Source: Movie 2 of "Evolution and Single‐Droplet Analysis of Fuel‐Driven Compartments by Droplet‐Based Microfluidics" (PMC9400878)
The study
A cell-free system. A synthetic peptide is chemically activated by the fuel EDC, which raises its charge from +1 to +3 and its affinity for a polyanion; the activated form hydrolyses back. The authors enclose this reaction in water-in-oil microfluidic droplets (about 33 pl), trap them in chambers and image them by confocal microscopy.

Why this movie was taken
To view the mixture soon after fuel and peptide are combined. If this is Movie 2, it contains 8 mM peptide, 5 mM polystyrene sulfonate and probably 20 mM EDC, pH 5.3, with the dye sulforhodamine B, excited at 552 nm, to visualise peptide-polyanion-rich material. Pseudocolour runs from dark to bright with intensity. Single panel, one microfluidic droplet, probably one mid-height plane. No scale bar or clock; frame interval not stated.

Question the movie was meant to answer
Does the distribution of fluorescence inside the microfluidic droplet change after fuelling, and if so when, where and how?

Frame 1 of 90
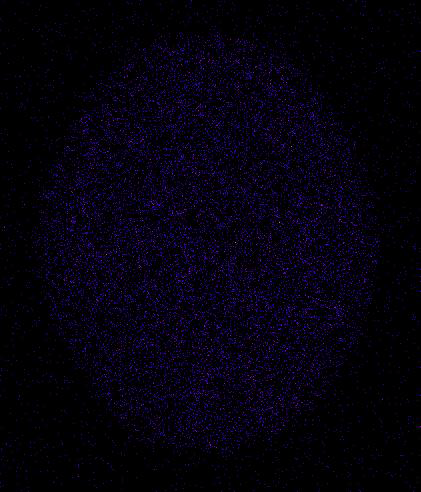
The system is a cell-free reaction sealed in one water-in-oil droplet, a tiny chemical reactor holding the peptide, a polyanion (probably polystyrene sulfonate), the fuel EDC and the dye sulforhodamine B. At rest the peptide carries a net charge of only +1 and binds the polyanion weakly. In related work from this chemistry, EDC converts the peptide's paired carboxylates into a cyclic anhydride, removing two negative charges. The resulting +3 peptide can bridge polyanion chains, and the two can separate from water as a dense liquid, a complex coacervate. Water hydrolyses the anhydride, so such compartments last only while activation keeps pace with deactivation. The experiment asks whether, when and where peptide-polyanion-rich material appears after fuelling, with the dye reporting it by accumulating there.

For now the mixture appears to be a single phase. Sulforhodamine B spreads faintly through the whole aqueous interior, while the surrounding oil is nearly empty of signal. The close-up shows only pixel-scale speckle, which at this low signal is probably detector noise, with no compact bright bodies and no enriched rim at the oil interface. Activation may already be under way: activated peptide below the threshold for phase separation, or assemblies too small or too faint to resolve, would look the same.

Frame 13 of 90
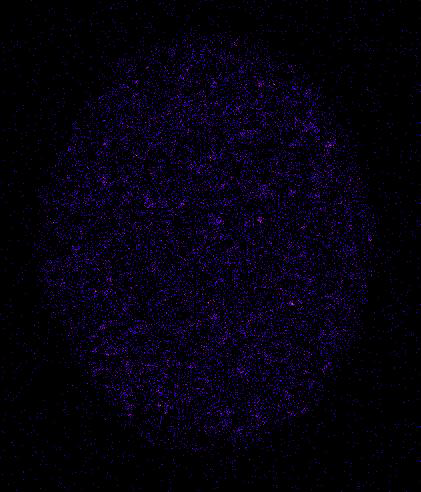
The mixture is beginning to separate: peptide-polyanion-rich material is probably condensing out of what had been a uniform solution. Sulforhodamine B stays evenly speckled through about frame 7. Faint multi-pixel patches are hinted at around frame 9, then become more numerous and distinct by frames 11 and 13, which is more clustering than the earlier noise produced. The likely cause is that EDC has raised the +3 peptide past the threshold at which it can hold polyanion chains together in a dense phase that takes up the dye.

The patches arise throughout the interior, near the oil boundary as well as deep inside, with no continuous enriched rim. That fits nucleation in the bulk of a well-mixed solution better than condensation started by the oil interface. They are still weak and close to the noise, so their size, number and liquid character cannot be judged, and single patches cannot be followed between frames.

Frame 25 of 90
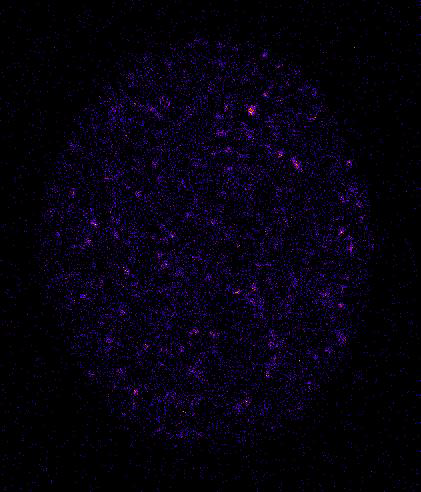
The new phase is now established: peptide-polyanion-rich material has gathered into discrete bodies that stand clear of the noise, which strengthens the earlier reading of phase separation. Sulforhodamine B patches sharpen gradually through frames 15 to 21, and by frames 23 and 25 many are compact, a few of them much brighter than anything at frame 13. About twice as many can be told from noise as at frame 13. Activation by EDC is probably still outpacing hydrolysis, so +3 peptide keeps joining polyanion in the dense phase. Small bodies may also be colliding and fusing.

The bodies remain scattered through the interior and along its edge, still without a continuous rim. The solution between them looks slightly darker, as expected if dye is moving into the dense phase; the signal summed over the interior has not fallen, so bleaching is an unlikely cause. Their positions change from frame to frame, consistent with diffusion through a thin optical section, so no single body can be followed. One elongated body could be two touching, or one that moved during the scan; no fusion is actually seen.

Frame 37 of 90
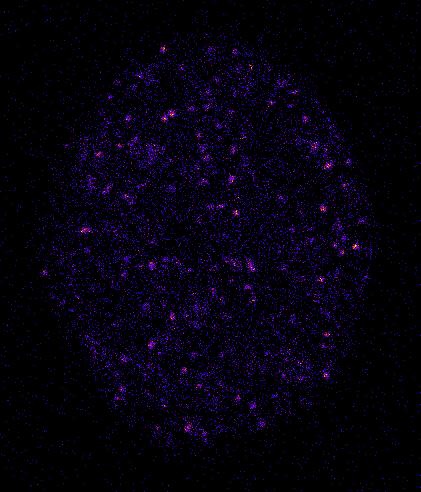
The dense phase is still maturing: more of the peptide-polyanion-rich material now sits in compact, bright bodies, and less of the sulforhodamine B signal lies in the haze between them. Bright bodies were few at frame 25, become commoner by about frame 33 and stay common through frame 37, a gradual rise with no sudden burst. Continued EDC activation could be feeding +3 peptide into existing bodies, while collisions and fusion merge small ones. The frames cannot separate these routes, since dye brightness reports enrichment rather than the anhydride itself.

The bodies remain small and dispersed, with none clearly dominating, so any coarsening is at an early stage. Close pairs appear at frames 33, 35 and 37, but they cannot be matched between frames, and no pair is seen to merge. Faint, broader patches among the sharp bodies are probably bodies above or below the focal plane, or clusters too small to resolve. The oil interface still gathers no continuous layer.

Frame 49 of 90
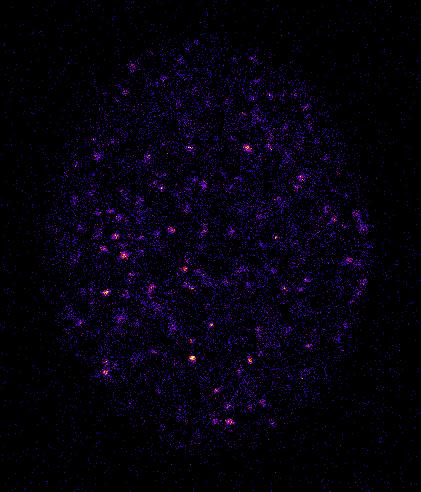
The dense phase keeps coarsening slowly: the peptide-polyanion-rich bodies that hold the most sulforhodamine B are brighter and more sharply bounded than at frame 37. From about frame 43 onward, each frame catches at least a few bodies with intense centres, while many dimmer ones persist, so the population is becoming more uneven. The brightening need not mean richer composition. A body smaller than the optical section is averaged with surrounding solution, so simple growth would also make it look brighter.

Growth probably comes from collision and fusion, perhaps with continued supply of +3 peptide, but no merger can be followed because bodies still change position between frames. A broad, dim patch at frame 47 is gone by frame 49, and is probably an out-of-focus body or a passing cluster. Nothing shows net dissolution, so hydrolysis has not visibly overtaken activation. The bodies remain dispersed, with no continuous layer at the oil interface.

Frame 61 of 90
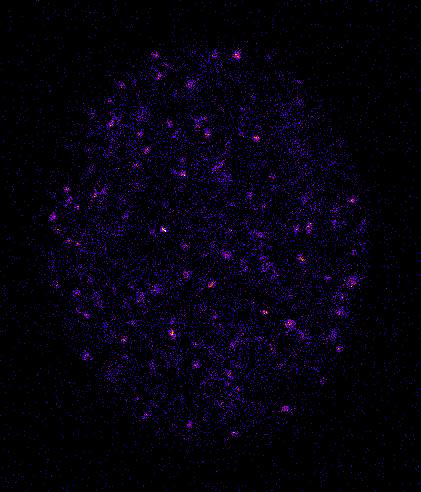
The dense phase persists, but its earlier rise has levelled off. Peptide-polyanion-rich bodies stay small, numerous and scattered, and their sulforhodamine B brightness varies between frames without a clear trend. Frames 51 to 57 catch somewhat more bright bodies and frame 61 fewer, a difference too close to the frame-to-frame flicker to count as dissolution. The number of detectable bodies no longer climbs and may be starting to slip.

A plateau could mean that EDC activation and hydrolysis are nearly balanced, so the amount of +3 peptide changes little. Fusion could still be continuing unseen. In the same lab's related peptide-polystyrene sulfonate system, bodies are denser than their surroundings, sink and fuse at the bottom of the aqueous droplet (PMC11865504), so the largest may leave this plane and hide growth. Bleaching is a weaker explanation, since the signal summed over the interior is steady.

Bodies sit in tight groups at frames 55 and 57, as they would before fusing or when passing by chance. The groups do not persist recognisably, and no merger is seen. Bodies near the oil boundary remain separate, so the dense phase is still not visibly wetting it.

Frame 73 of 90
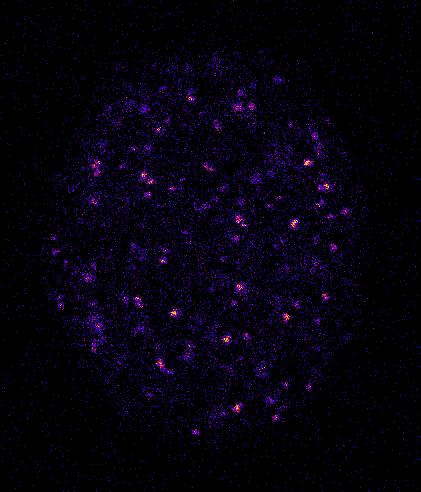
Coarsening is continuing: the peptide-polyanion-rich material is now carried by fewer, larger and brighter bodies. Bright sulforhodamine B centres become more common from about frame 64, and by frames 68 to 71 a few bodies exceed almost anything before this interval, while the bodies that stand clear of noise fall from about 120 per plane near frame 50 to about 100. Frame 73 keeps many bright bodies, with less haze between them. The plateau I described at frame 61 was therefore probably a lull within the flicker.

Brighter bodies in smaller number fit fusion better than fresh nucleation, since merging concentrates existing dense phase into fewer bodies. Ripening, in which small bodies lose material to larger ones, could contribute, as could +3 peptide still being supplied by EDC. The aqueous droplet's own cross-section has meanwhile contracted by roughly a tenth since the start, through water loss to its surroundings or a slight change of plane. Water loss should crowd the bodies, so it does not explain their falling number. Elongated or paired bodies at frames 67, 69 and 71 could be fusion partners, but no merger can be followed. Dissolution is not evident, and the oil interface still lacks a continuous layer.

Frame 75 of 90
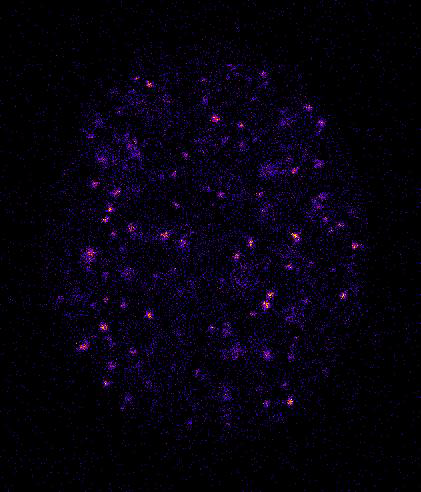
The dense phase holds steady over this short interval: dozens of discrete peptide-polyanion-rich bodies persist, with number and sulforhodamine B brightness within the usual flicker. There is no sign of net dissolution, so enough +3 peptide probably remains to keep polyanion condensed, though the dye cannot show whether EDC is still renewing it or the bodies are merely slow to dissolve. Two frames are too few to show the slow coarsening of the preceding interval either continuing or stopping.

The whole arrangement of bodies changes from one frame to the next, which suggests free bodies carried by diffusion or flow, not a gelled network fixed in place. Such mobility lets bodies meet, and a nearly touching bright pair at frame 75 shows how close they come, but no merger is seen. The oil boundary still gathers no continuous layer.

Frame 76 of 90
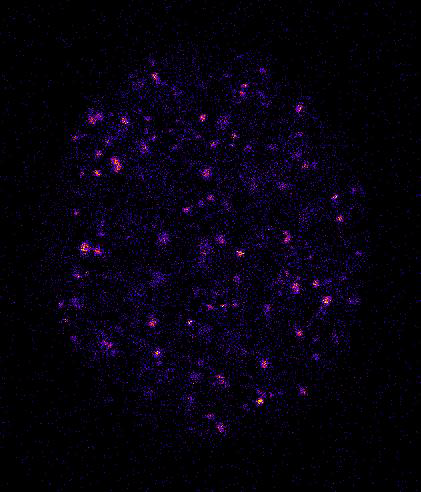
The dense phase is essentially unchanged over this single frame step. Peptide-polyanion-rich bodies remain numerous and dispersed, and their sulforhodamine B brightness stays within the usual flicker, so neither fresh condensation nor net dissolution is evident.

Even one step reshuffles the bodies too much to match them, so they probably move about as far as their spacing between frames, or drift in and out of the optical section. The bright pair from frame 75 therefore cannot be traced to any outcome.

One bright body is now clearly elongated, about twice as long as its neighbours. Two bodies in contact, or just starting to fuse, would look like this, since a small liquid body should round up under surface tension after merging. Overlap in depth or movement during the scan would also explain it, so it is not evidence of fusion. Bodies near the oil boundary stay separate.

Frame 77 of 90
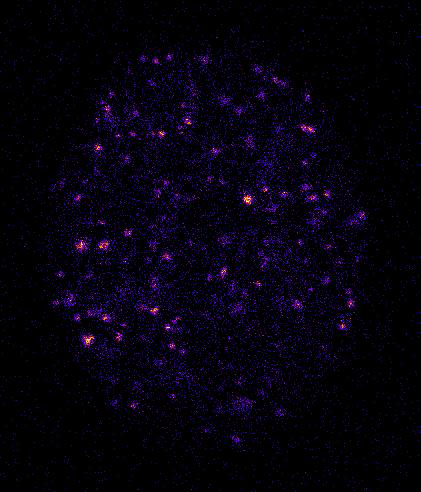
The dense phase remains in place with no net change: dozens of peptide-polyanion-rich bodies are still dispersed through the interior, and their sulforhodamine B brightness stays within the usual flicker. The lower part of the interior holds fewer bright bodies than one frame earlier, but a single reshuffle through a thin optical section could produce that, so it is not evidence of dissolution.

The elongated body from frame 76 has no recognisable counterpart, so whether it rounded up, split or left the plane is unknown. Two bright bodies near the left boundary lay almost touching at frame 76, and a similar pair now sits there with a clear gap. If they are the same two, which is only a guess given how far other bodies move, close approach did not lead to fusion. They may have been at different depths, or near-contact may often fail to merge bodies. Coarsening by fusion therefore remains an inference.

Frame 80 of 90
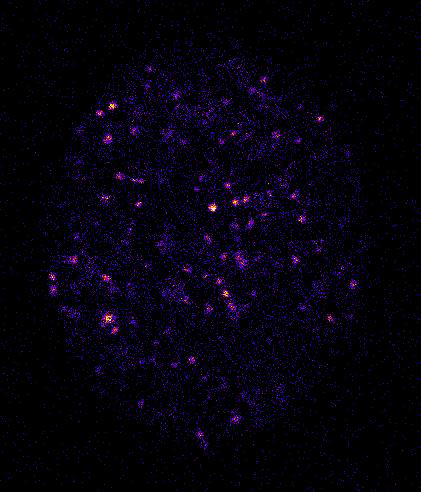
The dense phase persists without clear growth or loss: peptide-polyanion-rich bodies stay numerous and scattered, and their sulforhodamine B brightness remains within the usual flicker. Enough +3 peptide is therefore probably still holding polyanion condensed.

The largest bodies may be easier to follow than I suggested. A bright body in the lower left occupies nearly the same neighbourhood in all four frames, and another near the centre could be the same one from frame 78 to 80, shifting by a few body widths per frame. Both identities are guesses, but larger liquid bodies should diffuse more slowly and so stay in view longer. The lower-left body has a small, separate neighbour at frame 80; this is proximity, not fusion.

The lower interior stays poor in bright bodies throughout, so a single reshuffle, my reading at frame 77, explains this less well. Slow internal flow or uneven mixing could; dim bodies remain there, so local dissolution is not established.

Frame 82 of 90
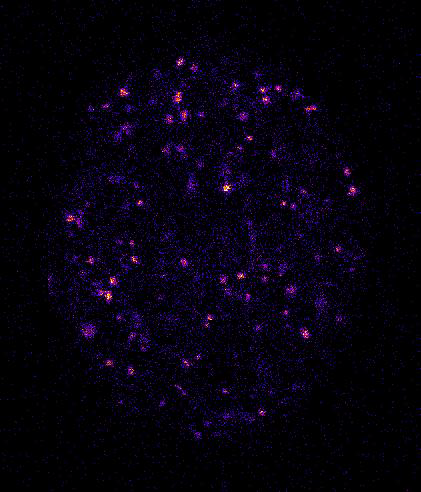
The dense phase persists with no net growth or dissolution, and peptide-polyanion-rich bodies remain numerous, separate and mobile. The large lower-left body gives the best clue to how they move. What is probably the same body stays bright at frame 81, shifted slightly toward the boundary, and by frame 82 a broad, dim patch lies one similar step further along. A body drifting out of the optical section would spread and fade like this, so the loss of sulforhodamine B brightness probably reflects depth. Rapid dissolution is less likely, because comparable bodies nearby stay bright.

The bright central body has no clear counterpart at frame 81, so the one near there at frame 82 may be different, and size alone does not guarantee a traceable path. Several moderately bright bodies now occupy the lower interior, which argues against lasting local dissolution there and fits redistribution by diffusion or slow flow. Close pairs remain, without a traceable merger, and the oil boundary gathers no continuous layer.

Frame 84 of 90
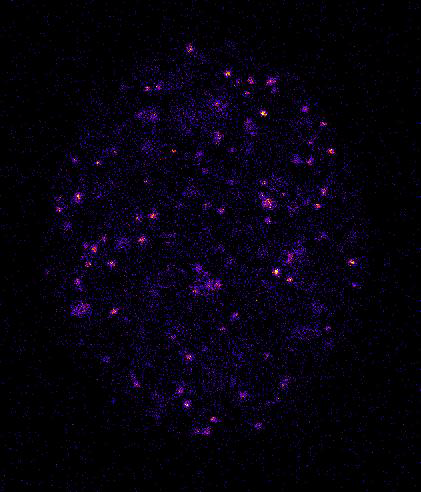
The dense phase stays in place, with peptide-polyanion-rich bodies still numerous and dispersed. Frames 83 and 84 hold somewhat fewer intense sulforhodamine B centres and more broad, dim patches than frame 82, but this is within the usual flicker and does not establish dissolution.

The lower-left body offers a further clue. Close to where it had faded to a broad patch at frame 82, a compact bright body sits at frame 83, and a broad, dim patch lies slightly further along the boundary at frame 84. If these are the same body, which is a guess, it moved through focus and out again. A dissolving body would not be expected to recover, so this favours depth as the cause of its fading.

A loose group of small bodies in shared haze appears near the centre at frame 84. It could be bodies gathering before fusion, or several overlapping at different depths; no merger is seen. Bodies throughout the lower interior further weaken the case for local loss there.

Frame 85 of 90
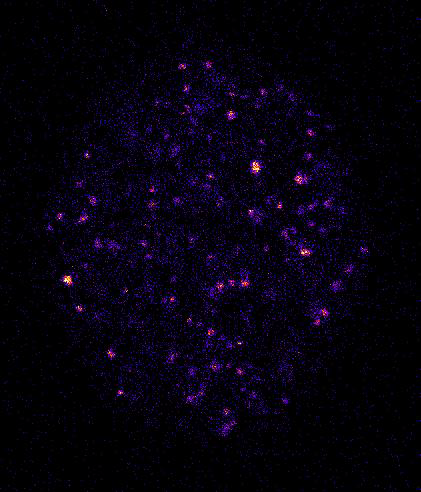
The dense phase persists, and several large, intense peptide-polyanion-rich bodies are back in view. The scarcity of bright sulforhodamine B centres at frames 83 and 84 was therefore probably sampling by the thin optical section, not the start of hydrolysis-driven dissolution. The brightest body, in the upper right interior, had no equally bright neighbour one frame earlier, but a broad, dimmer body lay three to four body widths away and could be the same one before it came into focus. That is likelier than growth within one step, though a merger between frames cannot be excluded.

Where the loose central group lay at frame 84, three distinct small bodies now sit in a row. If they are the same material, which is a guess, the group was separate bodies overlapping in depth or passing close together, and they have not fused into one.

The lower-left trail becomes ambiguous: a small compact body sits where the broad patch was, and a much brighter one lies further up the boundary. Either could be its continuation, so that track should not be pushed further.

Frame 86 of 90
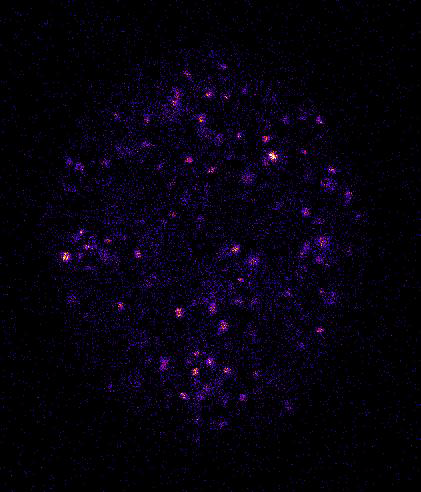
The dense phase persists with no net growth or loss: peptide-polyanion-rich bodies remain numerous, separate and scattered, and overall sulforhodamine B brightness stays within the usual flicker. The two most intense bodies are the most informative. The one in the upper right interior probably reappears one to two body widths away, and the one by the left boundary a similar distance further along it. If these matches are right, which is still a guess, both bodies kept their bright cores while moving, as intact bodies would. Both shifted roughly upward in the image, so slow internal flow may add to diffusion, but two bodies over one step cannot show that.

The upper right body now has a dim neighbour at its edge, which could be a fusion partner or a body at another depth. The central row of three has no recognisable counterpart, so whether those bodies fused, dispersed or left the plane is unknown. The oil boundary still gathers no continuous layer.

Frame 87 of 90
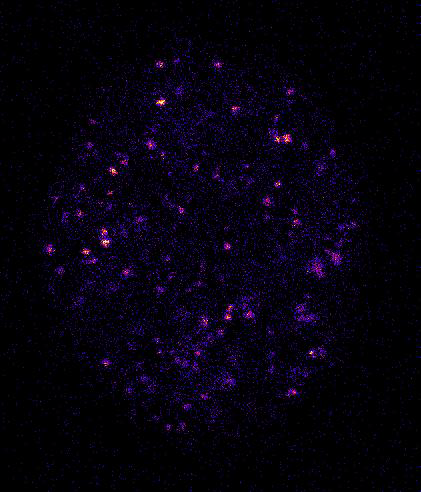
The dense phase persists with no net growth or loss: dozens of peptide-polyanion-rich bodies remain dispersed, and their sulforhodamine B brightness stays within the usual flicker. The informative place is again the upper right interior, where two bright bodies now sit side by side, touching or nearly so, with two distinct centres. One is probably the intense body from frame 86, shifted about two body widths. Its partner could be the dim neighbour at its edge, now better in focus, or another body that lay just above it. If so, close approach did not produce a single rounded body within one step, though overlap in depth would look the same.

Other tight pairs appear near the left boundary and below the centre, also unmerged. The left-boundary body's likeliest counterpart is dimmer and lies further outward with little upward shift, which weakens my suggestion of a shared upward flow. No continuous layer forms at the oil interface.

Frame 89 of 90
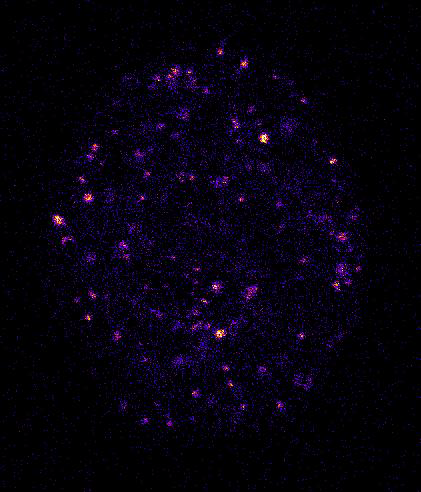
The dense phase persists without net growth or loss over these frames, and the upper right interior offers a candidate merger that does not hold up well. The two touching peptide-polyanion-rich bodies of frame 87 are replaced at frame 88 by one compact, rounded body in nearly the same place, with brighter sulforhodamine B signal than either. It probably reappears at frame 89, about two body widths away and still single and intense. Two liquid droplets merging and rounding up under surface tension could produce this. However, the single body at frames 88 and 89 holds about as much total signal as the single body at frame 86, less than at frame 85, and is no larger, so no gain of material from a partner is detected. The same body returning to focus while its partner left the plane explains this at least as well. Clipping of the brightest signal limits the comparison.

The left-boundary body, dim at frame 87, probably brightens over the next two frames, as it would if it were returning to focus. The other tight pairs cannot be traced. A cluster of small bodies now lies near the upper oil boundary, but they remain distinct, with no continuous layer.

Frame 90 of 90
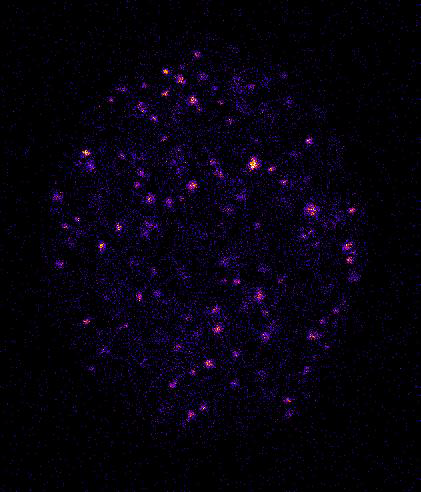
The movie ends with the dense phase still present: dozens of separate peptide-polyanion-rich bodies remain dispersed. Intense sulforhodamine B centres are about as common as at frame 89, so hydrolysis-driven dissolution has not visibly begun.

The single bright body in the upper right interior probably reappears about three body widths away, still single but somewhat broader. A small neighbour sits nearby with a clear gap. Its persistence as one body does not show that it arose by fusion, because a body of similar size and signal was already there at frame 86. Near the upper oil boundary, the tight cluster is replaced by several well-spaced bodies; if they are the same ones, they drifted apart without merging.

Overall, the dense phase appeared in the bulk around frames 9 to 13. Bodies multiplied until about frames 43 to 54, then became slowly fewer while the brightest intensified and the solution between them dimmed, as expected of coarsening, probably largely by fusion. It formed no continuous layer at the oil, and any later dissolution lies beyond this recording.

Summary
This cell-free reaction uses chemical fuel to make short-lived compartments. EDC activates the peptide from +1 to +3; in the same lab's closely related system this forms a cyclic anhydride with a half-life of about 45 seconds (PMC9828839). The activated peptide can then bridge a polyanion, probably polystyrene sulfonate, into a dense phase, while hydrolysis works against it. Sulforhodamine B reports enriched material, not the anhydride itself.

The contents looked uniform from frame 1 to about frame 7. Faint patches were hinted at around frame 9 and were distinct by frames 11 to 13, consistent with activated peptide passing the threshold for phase separation. Compact bodies were established by frames 23 to 25. Their number rose to about 120 in the plane around frames 43 to 54, then fell slowly to about 100 by frame 70 and stayed near that. The brightest bodies kept intensifying, unevenly, from frame 49 to 90, and the solution between bodies dimmed. Fewer, brighter bodies mean coarsening, which slowed or became harder to see against flicker after frame 73. Fusion probably drove much of it, but no merger was demonstrated. Without a clock, times are frame numbers only.

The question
Yes, the distribution changes: dye that was evenly spread gathers into many small bodies. The onset lies around frames 9 to 13, and discrete bodies are clear by frame 25; comparing frame 1 with frames 49 and 90 shows the change most plainly. Bodies arise throughout the imaged interior, including near the oil, without a continuous rim, which favours condensation in the bulk. The signal summed over the interior does not fall as they form, so this is redistribution, not bleaching.

The movie answers where clearly within one plane, but when only in frames, with noise blurring the onset. It answers how only partly: gradual condensation followed by slow coarsening is well supported, but fusion, ripening and new supply cannot be separated. There is no unfuelled control, and dissolution is not seen. Two other recordings from the paper show bodies coarsening into a few large ones and then dissolving, so this movie probably covers only the early part of such a cycle.

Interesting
1. The bodies rearrange almost completely between frames. In the second half, weak matching between successive frames suggests steps of about one to three body widths with no common direction, so diffusion or disordered flow is likelier than steady drift. I am fairly sure they are mobile, but not why. Faster volumetric imaging with tracer beads would separate diffusion from flow.

2. Close pairs are common, yet no convincing merger is seen. At frame 88 one bright body replaces a touching pair, but it holds about as much signal as the single body at frame 86, so refocusing explains it at least as well as fusion. In the paper's other recordings, touching bodies do become single round ones, and a related peptide-polystyrene sulfonate system sinks and fuses at the droplet's bottom (PMC11865504). Here many pairs may only overlap in depth, and fusion may occur mainly below this plane. Confidence is low. Rapid three-dimensional imaging would test this, and photobleaching recovery would test whether the bodies are liquid.

3. No continuous layer forms at the oil boundary, although bodies often lie near it. The surfactant-coated interface probably resists wetting. I am moderately sure of this for this plane, but a thin film or sedimented layer could be missed. Imaging the droplet's top and bottom, and changing the surfactant, would test it.

4. The aqueous droplet's cross-section contracts steadily, by about 12% in area over the movie. Water loss would do this and would concentrate peptide and polyanion, aiding condensation; a slow change of focal plane would look the same. A reference dye that stays out of the dense phase, imaged in three dimensions, would tell them apart.

